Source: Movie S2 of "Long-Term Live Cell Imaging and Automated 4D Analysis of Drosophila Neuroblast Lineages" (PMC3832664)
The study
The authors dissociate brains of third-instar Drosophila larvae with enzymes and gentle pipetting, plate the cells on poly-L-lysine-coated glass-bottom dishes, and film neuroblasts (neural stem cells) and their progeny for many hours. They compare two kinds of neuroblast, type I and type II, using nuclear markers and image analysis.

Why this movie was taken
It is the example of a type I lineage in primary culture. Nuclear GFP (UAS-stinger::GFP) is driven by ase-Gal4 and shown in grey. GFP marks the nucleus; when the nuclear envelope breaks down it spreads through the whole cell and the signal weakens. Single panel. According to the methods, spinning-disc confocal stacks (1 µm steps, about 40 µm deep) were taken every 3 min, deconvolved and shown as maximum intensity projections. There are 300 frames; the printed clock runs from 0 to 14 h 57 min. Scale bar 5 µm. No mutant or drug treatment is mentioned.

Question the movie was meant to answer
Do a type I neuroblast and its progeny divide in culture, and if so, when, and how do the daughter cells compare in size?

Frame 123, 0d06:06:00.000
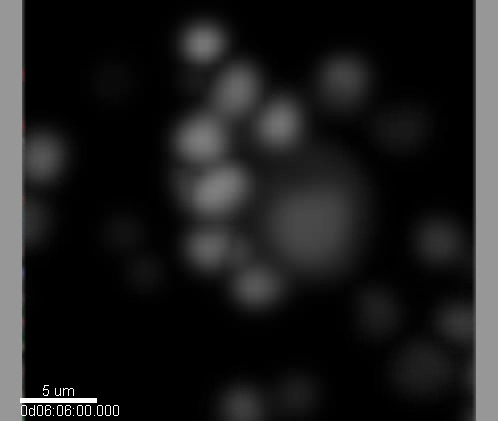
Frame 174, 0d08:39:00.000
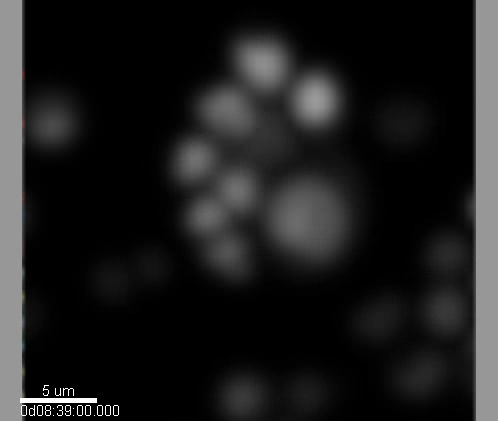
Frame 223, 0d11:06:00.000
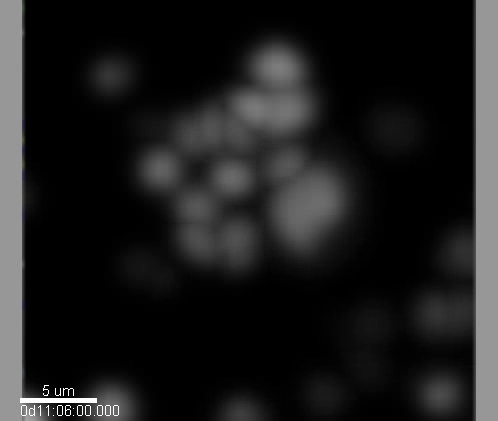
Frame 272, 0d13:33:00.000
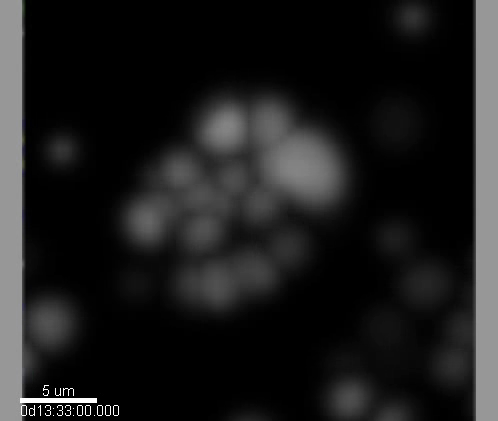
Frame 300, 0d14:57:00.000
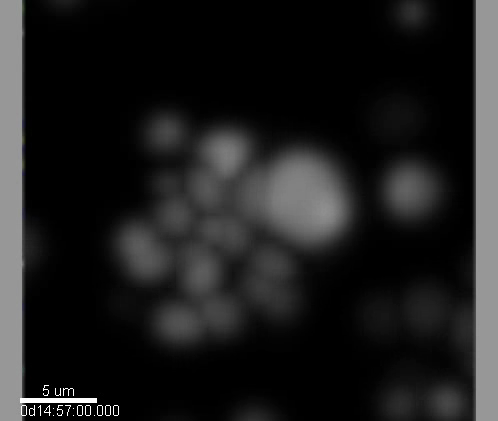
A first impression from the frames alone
The neuroblast slows abruptly: one cycle close to two normal cycles long, then more than four hours without mitosis. Frames: losses of the nuclear barrier or furrows are 69-75 min apart through 8:24. The next loss of the barrier comes about 144 min after the previous one (8:15 to 10:39), and none follows by 14:57, at least 258 min later. There is no obvious gradual lengthening beforehand. Inference: the first long gap is about twice the normal cycle, so one round of mitotic entry may have been skipped, rather than every phase stretching slowly. A growth or nutrient checkpoint, light damage, quiescence or an approaching exit would also fit. One gap cannot establish that cycles are skipped in whole units.

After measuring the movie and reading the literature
A cultured fly neural stem cell abruptly slows
A fly neural stem cell in a dish divides about every 71 minutes for eight hours, then takes 144 minutes for one cycle and does not divide again for at least four hours; three other stem cells in the same study also slow, by varying amounts rather than whole cycles, and the authors had already noted the growing variability.

In this film a type I neuroblast, a neural stem cell from the larval fly brain, divides like a clock and then slows. Tracking its nuclear signal gives intervals between nuclear envelope breakdowns of 72, 69, 69, 69, 72, 72 and 72 min, then one of 144 min, then nothing for at least 258 min. No division was overlooked: the trace finds all nine visible mitoses, each four to five frames long, and never falls below 98 grey levels well inside the two long intervals, against about 40 in mitosis. The frames agree. The observation is confirmed, in one cell.

The interpretation, that one round of mitotic entry was skipped, is not supported. The test that would show it directly, a cell-cycle phase or DNA marker, cannot be run on these films. The first reader's own refutation test could be run: late slowing appears in all three other scoreable lineages, but their long gaps are 1.4, 3.3 and 3.7 times the early ones in Movie S5, 2.2 in S3 and 1.7 in S4. Only one of the five is near two. These lineages are type II, so type I multiples are not formally excluded.

Shrinkage often comes first. Nuclear area falls before the slowing by 34% here, 26% in S5 and 41% in S3; S4 is too noisy to say. But size does not simply set the pace: S3 kept normal timing for about three cycles after shrinking, and S5 slowed further while its nucleus was somewhat larger. Work reviewed in PMC5665480 describes ecdysone-exposed neuroblasts that shrink and divide slowly, and this medium contains ecdysone. That link is inference; no film without hormone, or with another light dose, exists. Progeny of the same clone still enter mitosis during the pause, so the whole clone has not stopped. Permanent exit is unproven, since the S5 neuroblast divided after gaps of 282 and 315 min.

The source paper already reports the phenomenon. It says that neuroblast cycle length became increasingly variable with time and uses only the first 10 h for that reason. Its Figure 3C plots a type I neuroblast whose peak volume falls and whose last cycle reaches about twice the earlier length without division; Figure 3D, a type II lineage, does not slow within 10 h. Figures 1, 2, 4 and S1 do not show the pause.

What is left as new is small: the exact intervals of one cell, and the finding that long gaps do not fall at whole multiples. The slowing is real, repeats in the four lineages scored here, and is an acknowledged feature of this culture.

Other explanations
1. Skipped rounds of mitotic entry (first reader). For: 2.04x here, 2.2x in S3, about 2x or more in Fig 3C (open-ended). Against: 1.4x, 1.7x, 3.3x, 3.7x in S4 and S5 (4 of 5 closed long gaps outside this movie are not near 2x). A phase or DNA marker is the needed test and is absent. About 0.1 for this one gap.
2. Ecdysone-driven decommissioning as the cause. For: medium contains 5 ug/ml ecdysone; shrinking and slow division are described after ecdysone. Against: no late symmetric division seen; nuclei stop shrinking; S5 divides after both pauses. Untested: no ecdysone-free film. About 0.3.
3. Light dose or medium exhaustion as the cause. For: appears with time in 4 of 4 scored lineages. Against: progeny of this clone still enter mitosis at about 9:39 and 13:00. Untested: no dose or renewal series. About 0.35. (2 and 3 are causes inside the best explanation, not alternatives to it.)
4. Permanent exit or quiescence of this NB. For: 258 min without division. Against: the S5 NB divided after 282 and 315 min. About 0.15; film ends too soon.
5. Artefact or missed mitosis: below 0.02.

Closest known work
Nearest: PMC3832664 (source, opened): same cells and culture; states rising cycle-length variability and plots shrinking volume followed by a prolonged cycle. Left as new: only the exact intervals of this one cell and the absence of integer multiples in 5 long gaps.
PMC5665480 (opened, passages): introduction, citing Homem 2014 and Maurange 2008: after an ecdysone pulse NBs shrink through sluggish regrowth, divide slowly and end in a symmetric division. Same: shrink, then slow. Different: in vivo pupal stage; no terminal division here. Homem 2014 itself was not found by search and not read.
PMC3379951 (opened, passages): dissociated third-instar brain cultures keep PH3-positive cells for six days. Same: primary culture. Different: population counts, no single-NB cycle times.
PMC5155522 (search abstract only, not opened): ecdysone-induced G2 arrest in Drosophila cell culture; different cells.

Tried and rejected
Inscribed-circle detector and first tracker lost the NB after frame 214. Circle fits to mitotic cell diameter were unstable late (8.2-12.2 um) and are not used. Automatic S3 and S5 traces failed late, so those NEBDs were read by eye from consecutive frames; S4 was read from every second frame, so +/-1-2 frames. Integer multiples tested and rejected. A simple size threshold was tested in S3, S4 and S5 and not supported (S3 frame-202 NEBD not sized because the NB was hidden; S5 last value unreliable, range 274-465 px).

